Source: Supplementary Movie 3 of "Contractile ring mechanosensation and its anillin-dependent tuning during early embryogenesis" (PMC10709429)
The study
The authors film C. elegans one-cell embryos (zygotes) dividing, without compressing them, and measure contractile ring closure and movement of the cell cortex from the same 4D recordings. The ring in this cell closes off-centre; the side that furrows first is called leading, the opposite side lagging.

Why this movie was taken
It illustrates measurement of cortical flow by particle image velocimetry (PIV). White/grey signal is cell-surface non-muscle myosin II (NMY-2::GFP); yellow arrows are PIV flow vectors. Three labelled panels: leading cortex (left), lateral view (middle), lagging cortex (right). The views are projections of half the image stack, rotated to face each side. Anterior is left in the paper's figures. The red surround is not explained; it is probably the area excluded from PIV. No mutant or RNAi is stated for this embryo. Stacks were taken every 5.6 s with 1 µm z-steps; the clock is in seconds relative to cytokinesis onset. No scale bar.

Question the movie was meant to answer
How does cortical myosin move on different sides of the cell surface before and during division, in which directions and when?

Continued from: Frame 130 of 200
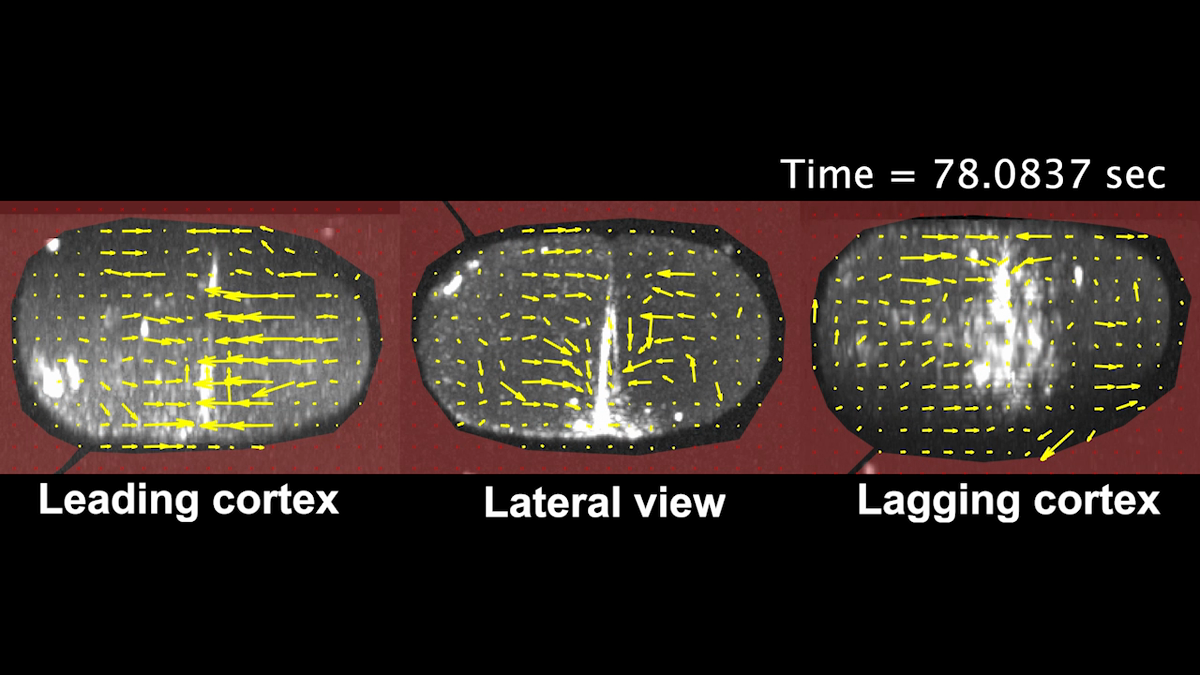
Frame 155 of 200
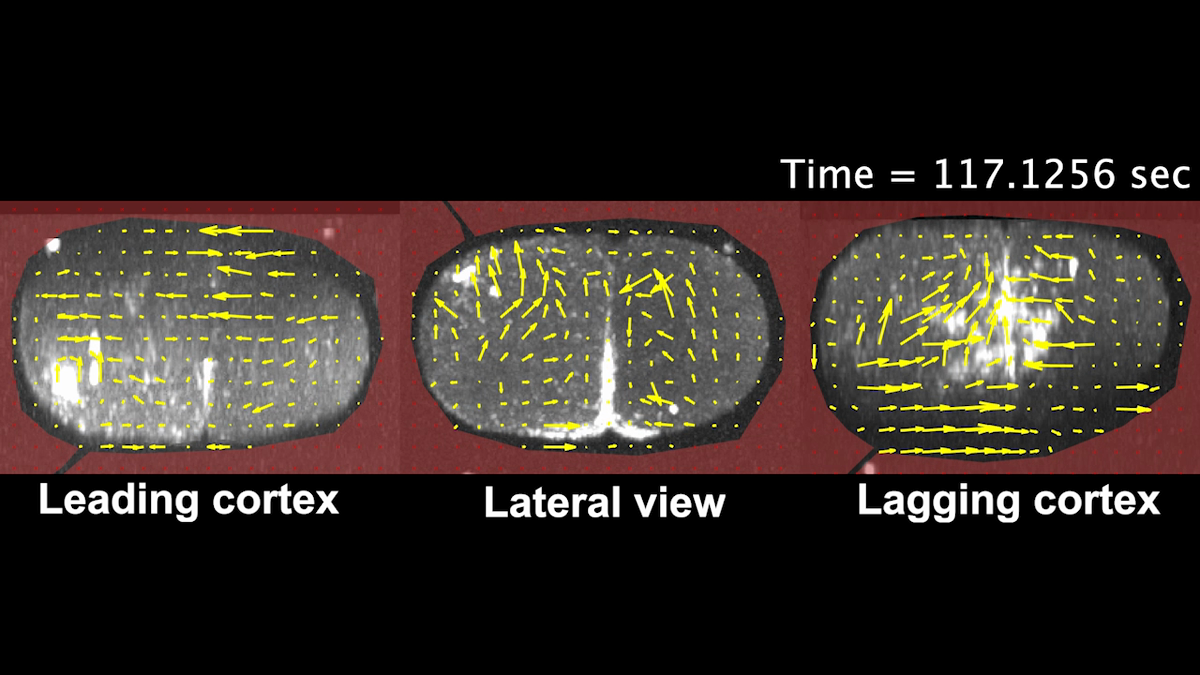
The ring keeps closing from the leading side, and the lagging side now shows its first sign of folding. In the lateral view the bright NMY-2 line shortens from its leading end toward the lagging margin, and the leading face keeps only remnants of the line on its flanks, as expected if the central arc has sunk inward. By 106 to 117 s, myosin at the lagging margin bends inward at the ring's base, forming a shallow cusp. The end-on recording agrees: the leading arc is just over halfway across, and the lagging arc first moves, by 3 to 4% of the diameter. The lagging band is still broad and patchy from outside, so furrowing there apparently starts before full compaction.

Inflow also switches sides. Anterior cortex surges toward the ring on the leading face at 84 to 95 s, so its weakening at 78 s was only a pause; by 100 s this flow has collapsed. The lagging cortex converges from both halves at 100 s, and strongly again at 117 s, perhaps because its arc now contracts effectively.

Sideways flow toward the leading side peaks at about 89 to 95 s, strongest anteriorly. The bright bodies at the anterior pole stop drifting at about 100 s, just as the leading inflow ends, supporting a pull from the leading furrow over a simple roll.

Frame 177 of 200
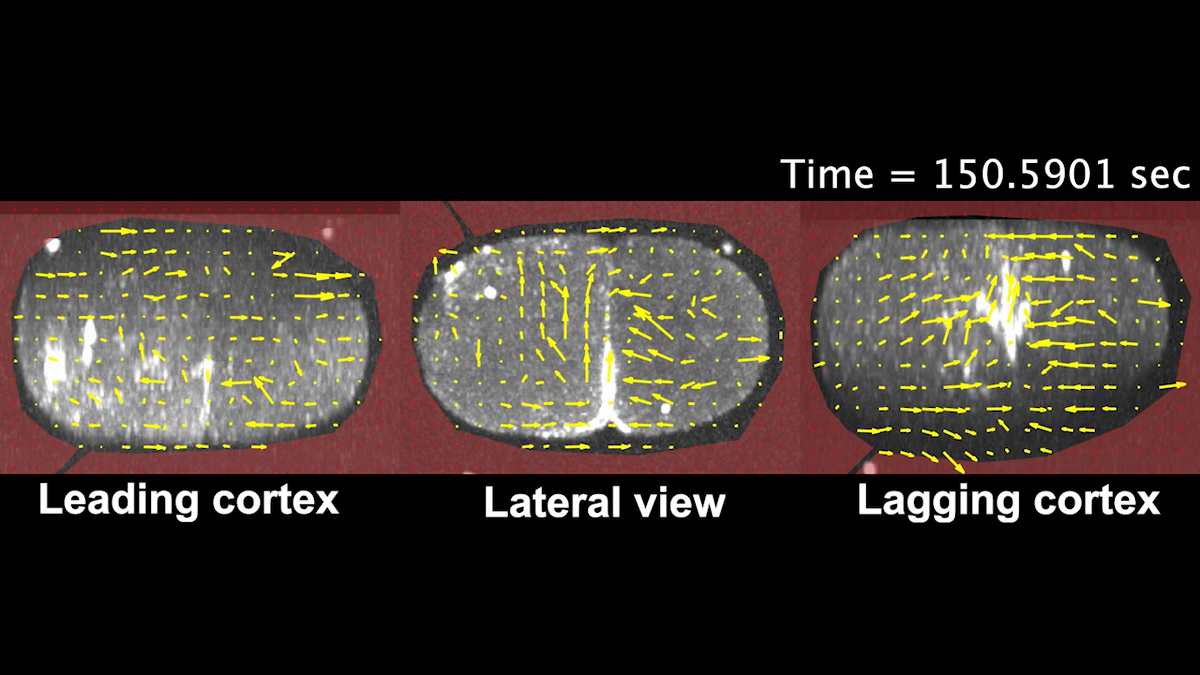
The lagging arc of the ring is now compacting in earnest, while the leading side has largely finished its inward movement. On the lagging face, NMY-2 patches from both sides draw toward a central line, so the broad cluster narrows to roughly half its width; the foci themselves travel inward, showing real cortical convergence, although some patches also fade. Anterior supply is strongest at 123 to 128 s, weakens, surges again at 145 s, and by 151 s inflow from the posterior half is the more coherent.

In the lateral view the cusp at the lagging margin deepens. The end-on recording shows what this means for the ring: the leading arc stops about 63% of the way across by about 139 s, while the lagging arc advances from about 5 to 16% of the diameter. Closure has therefore switched to the lagging side. The faint dotted trail behind the bright line is probably the closely apposed furrow membranes. Closure is still incomplete.

The leading cortex shows only weak, mixed flow, as expected once its arc is internal. Foci become more evident in its anterior half, perhaps as cortical myosin reassembles, although the display is also brightened. The lateral vectors pointing toward the leading side cross weakly textured regions, so I would not read them as cortical flow.

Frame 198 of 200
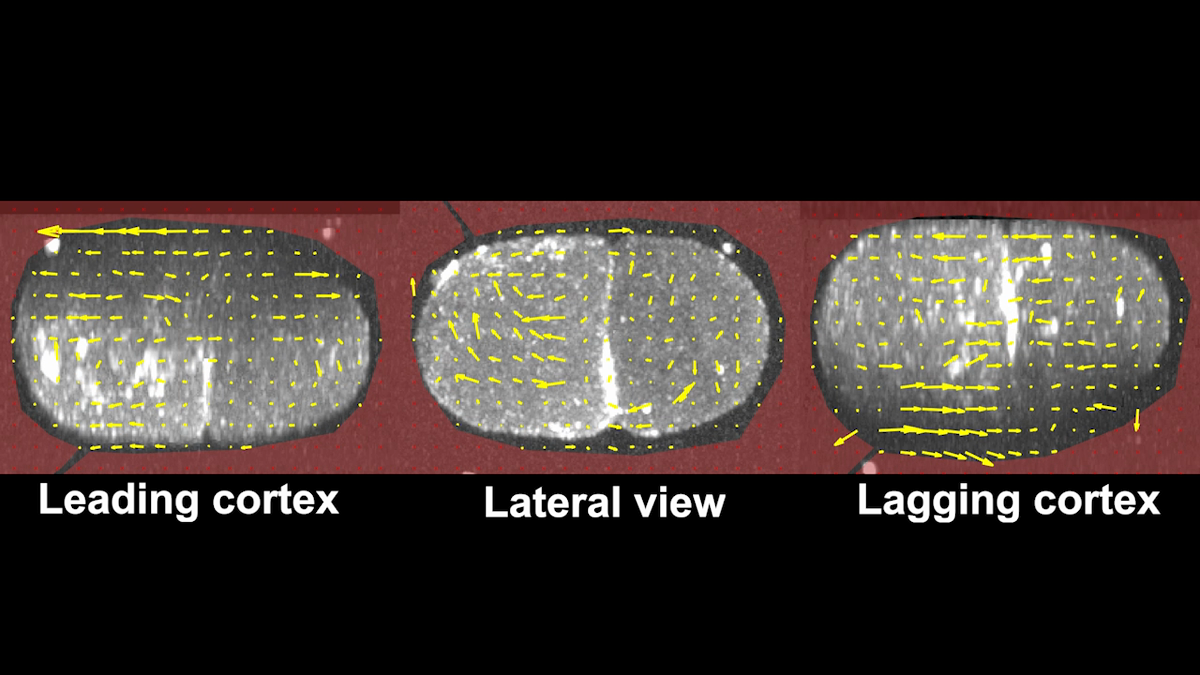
The lagging arc of the ring finishes condensing from a patchy cluster into a thin NMY-2 line, as the zygote approaches a two-cell arrangement. Cortex converges on it strongly from both halves at 156 s. Anterior inflow then dips, returns at 173 to 178 s and weakens in the final frame, about 184 s by frame spacing. Supply from the posterior half lasts until about 173 s and then fades too. The myosin patch on the line's anterior flank merges into it, and foci farther anterior creep toward it by roughly 2 to 4% of embryo length, so the late pull reaches beyond the ring but only weakly.

In the lateral view the bright line's leading end no longer retreats steadily, and the dotted trail becomes a continuous thin boundary, probably apposed daughter membranes. The lagging cusp narrows as its walls draw together. In the end-on recording the lagging arc keeps moving inward while the leading arc holds still, and the ring is about 90% closed at 184 s, so complete closure is not shown.

NMY-2 foci become more prominent on the anterior half of the leading face, with few behind the boundary, so the future AB cortex is probably rebuilding myosin faster than P1. The mixed flow there suggests little net ring-directed pull.

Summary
The zygote divides by shifting cortical contractility from its anterior to its equator. NMY-2 pulls on a connected actin sheet, so a strongly contracting zone can draw in neighbouring cortex. At −123 s myosin fills the anterior half with little coherent flow. The anterior cap then thins, and by −67 s an equatorial band forms while posterior cortex, with its foci, flows anteriorly on all sides. Around 0 s the leading cortex begins converging from both halves, and by 28 s its band is a thin line. From 33 to 78 s compaction spreads around the cell and the leading arc sinks inward, while the lagging band stays patchy. A cusp appears at the lagging margin by 106 to 117 s, and lagging myosin condenses into a line between about 120 and 184 s. An end-on view of what appears to be the same embryo (Supplementary Movie 1) shows the leading arc stopping about 63% of the way across by about 139 s, after which the lagging arc does the closing. The ring is about 90% closed at the end. Equatorial contraction, polar softening, transport and local recruitment probably act together, but tension, RhoA and turnover were not measured.

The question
The movie answers this well for directions and timing in one embryo. Before furrowing, lagging cortex briefly flows posteriorly (−111 to −84 s); anterior-directed flow from the posterior half then starts on the leading face by −89 s and dominates the lagging face by −67 s (frames 16 to 37). During cytokinesis, leading cortex converges from both halves, with anterior supply briefly strong at 0 s, sustained from about 11 to 72 s and again at 84 to 95 s, then quietens by 100 s (frames 80 to 155). Lagging cortex converges mainly from 100 s onward (frames 147 to 198). Foci move about 1.5% of embryo length per 5.6 s before furrowing and about 2% beside the young leading furrow; arrows are drawn several times longer. There is no scale bar, and dim cortex is poorly tracked.

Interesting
First, lagging cortex begins folding by 106 to 117 s while its myosin is still broad. The ingressing leading arc might pull it inward before it contracts effectively. Confidence is high for the order in this embryo, low for the cause; laser-cutting the leading arc and following the lagging cusp would test it.

Second, anterior cortex moves sideways toward the leading side in bursts from about 17 to 95 s. Bright bodies at the anterior pole drift with it and stop at about 100 s, when leading inflow ends, while a posterior surface spot moves far less. The leading furrow may pull cortex over the pole; a small roll or chiral torque might contribute. Confidence is high that the movement is real, moderate for the cause; forcing symmetric closure while tracking surface landmarks would help.

Third, NMY-2 foci become prominent on the future AB cortex by 184 s, with few on P1. Daughter cortices may inherit different polarity or cell-cycle timing. Confidence is moderate, since the display is also brightened late; imaging NMY-2 with RhoA and PAR reporters, in controls and par mutants, would test it.

